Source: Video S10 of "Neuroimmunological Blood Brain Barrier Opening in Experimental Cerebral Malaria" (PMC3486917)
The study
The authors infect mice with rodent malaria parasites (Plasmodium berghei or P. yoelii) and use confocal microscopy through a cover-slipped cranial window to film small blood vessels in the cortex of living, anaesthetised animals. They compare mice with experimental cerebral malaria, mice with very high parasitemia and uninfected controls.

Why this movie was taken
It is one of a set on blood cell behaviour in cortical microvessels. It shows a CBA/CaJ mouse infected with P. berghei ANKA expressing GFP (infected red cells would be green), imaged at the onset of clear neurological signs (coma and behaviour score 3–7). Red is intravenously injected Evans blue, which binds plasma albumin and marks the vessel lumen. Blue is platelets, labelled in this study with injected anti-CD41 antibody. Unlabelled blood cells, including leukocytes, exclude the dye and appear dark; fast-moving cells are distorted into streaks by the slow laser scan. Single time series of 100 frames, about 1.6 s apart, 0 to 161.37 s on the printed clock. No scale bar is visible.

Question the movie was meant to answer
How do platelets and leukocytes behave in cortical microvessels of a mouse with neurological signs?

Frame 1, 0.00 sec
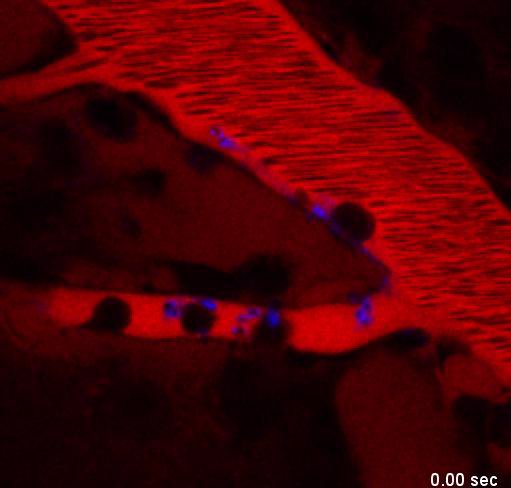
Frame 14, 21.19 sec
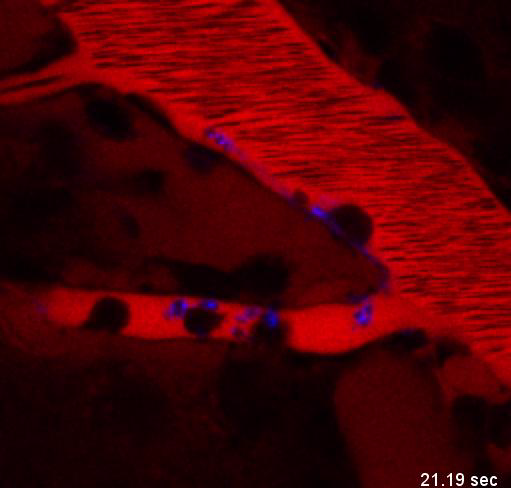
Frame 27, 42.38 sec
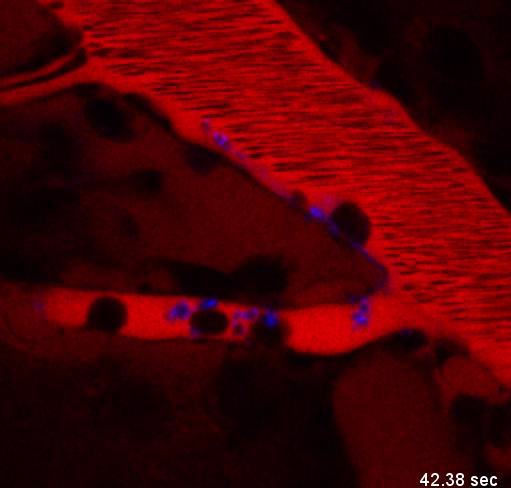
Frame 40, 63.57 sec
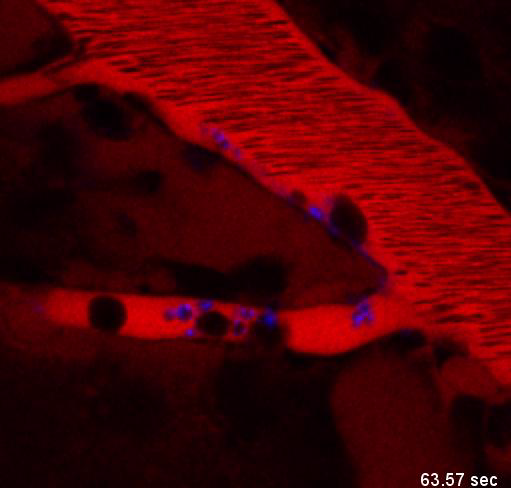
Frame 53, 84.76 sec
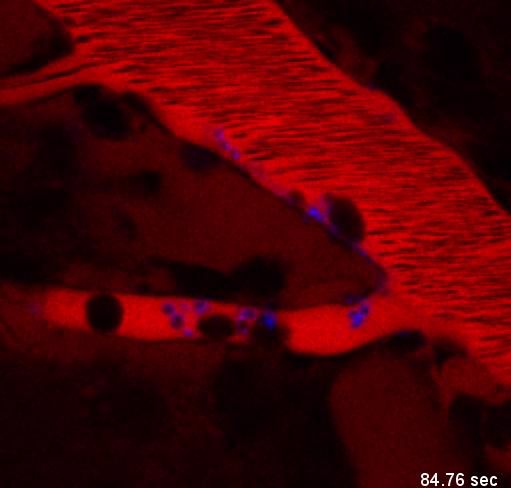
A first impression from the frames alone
Tail loss, slow slip, then sudden retrograde release. Frames: this leukocyte starts with a pointed wall tether, rounds up by about frame 40, slips slightly away from the junction, slips faster by frame 63, and is displaced by about a cell diameter in the next frame. Inference: the sequence resembles progressive failure of adhesive contacts, with load shifting to the remaining bonds until they give way, more than one random dislodgement. The final speed rules out crawling. Its direction is unexpected if the branch drains into the wide vessel, so local pressure may have reversed or the branch may run the other way. Part of the earliest slip is shared tissue drift.

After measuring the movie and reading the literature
Trapped white cell rounds up, slips, breaks loose
In a small brain vessel of a mouse with cerebral malaria, one white blood cell that looked stuck lost its pointed foot, slid about 0.7 µm in half a minute, then jumped about one cell length away from the junction and lodged again.

First the limits. This is one release, in one of four leukocytes, in one animal; nothing labels adhesion, and flow direction is unknown. A cause cannot be established.

What is seen is clear. A leukocyte that looks arrested in an 8 µm branch starts with a pointed foot on its far side from the junction. The foot is gone by frames 40-45. Until then its net displacement is no more than tissue drift. From frame 43 to 62 it creeps 3-4 px beyond seven reference patches, about 0.7 µm in half a minute. It then moves 9 px in one frame, nineteen times its usual jitter, and 40 px in the next, one cell length. It lodges at the branch's deeper end and stays for the last minute.

So the first reader's sequence stands with a correction: slip follows tail loss. Acceleration of the creep is not supported by a curvature test.

Focus shift is a poor alternative. A Z-stack of the same field shows the cell nearly filling the bore, bounds the focus change at about a micron, and contains no pointed tail in the planes tested. But the same Z-stack counts against the reader's inference. It seems to have been taken earlier, so this cell probably once held its place without a tail. The neighbouring leukocyte is a second counter-example: it crept 24 px and back without ever letting go. Neither tail loss nor creep is therefore a dependable sign of coming release.

What pushed the cell? After release, dye dims by 6% in the branch, while the wide vessel and tissue do not change; the 4% drop in the mouth pocket barely exceeds its other fluctuations. This suggests fluid moved. The neighbour turned from moving toward the junction to moving away at frame 54, before the release, and moved faster afterwards. A slow reversal of pressure would explain both cells; so would crawling of the neighbour. Against a sudden pressure pulse, no other cell jumped. Apparent narrowing of the branch was a threshold effect. 'Retrograde' is unproved because the printed still is flipped.

The paper presents the field as arrest. Its still marks the other cells, and the passages searched describe no release; Figures S7, S8 and 9 show none. The nearest paper opened, from the same group, defines arrest as not detaching during observation. Capillary plugs that clear are known in other settings. What is left as new is this single followed release and re-lodging, a new case of a known kind.

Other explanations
(1) Change of pressure or flow drives it, adhesion passive (25-30%). FOR: the second leukocyte moves toward the junction until f54, turns before the release, and moves away from it faster afterwards: -0.19, -0.33, -0.52 px/frame at f56-63, 63-70, 70-98; branch dye rises to about f40 then falls. AGAINST: those speeds (about 0.06 µm/s) suit crawling; no jump of other cells at release; wide-vessel streaks and intensity unchanged.
(2) Cell-driven: tail is a uropod the cell retracts, then crawls until it lets go (10%). FOR: slow slip is within crawling speed. AGAINST: the final jump needs an outside push. Its first step cannot be told from the main reading.
(3) Focus or tissue drift (under 5%). AGAINST: left/right lumen ratio 0.80-0.86 before release, on the S11 calibration about 0.5-1 µm at most; no tail at any S11 plane tested; references do not jump.
(4) One cell leaves and another arrives between frames. Not excluded at 1.6 s, unlikely: f63 catches the cell already moving.

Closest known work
Nearest opened: PMC4256476 (by keyword). Same group and model; arrested leukocytes restrict venous flow; arrest defined as not detaching during observation. Left as new: one followed release with tail loss, slip and re-lodging.
PMC4102563 (opened by keyword): two-photon imaging of rolling (4.7-23 µm/s) and adherent monocytes in the same disease; no such sequence in the passages read.
PMC4222339 (opened by keyword): venous efflux model; no release found.
PMC9204343 (opened by keyword): capillaries plugged with microspheres recanalize with neural activity; says obstructions can be ephemeral or persistent and includes leukocyte plugs. Same kind of event; no staged single-cell release in the passages read.
Not opened, abstracts only: PMC8962364 (capillary stalling), PMC10431918 (uropod detachment of extravasating neutrophils), PMC9497066 (integrin bond tension).

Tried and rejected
Branch narrowing at release: present with a fixed threshold (42.5 to 41.8 px), gone with a relative one (41.25 to 41.14). Acceleration before f62: not significant. Spread of the dye step from mouth inward: pocket tau 0.8-1.1, mid-branch 1.3-1.6 frames, errors overlap. Flow direction from streak tilt: orientation unknown. Tail loss as a specific warning: weakened by the tailless cell in S11. Creep as a specific warning: the second leukocyte creeps and does not release. Platelet-cluster tracks too noisy. Phase correlation gave inconsistent, stepwise shifts, so template tracking was used.

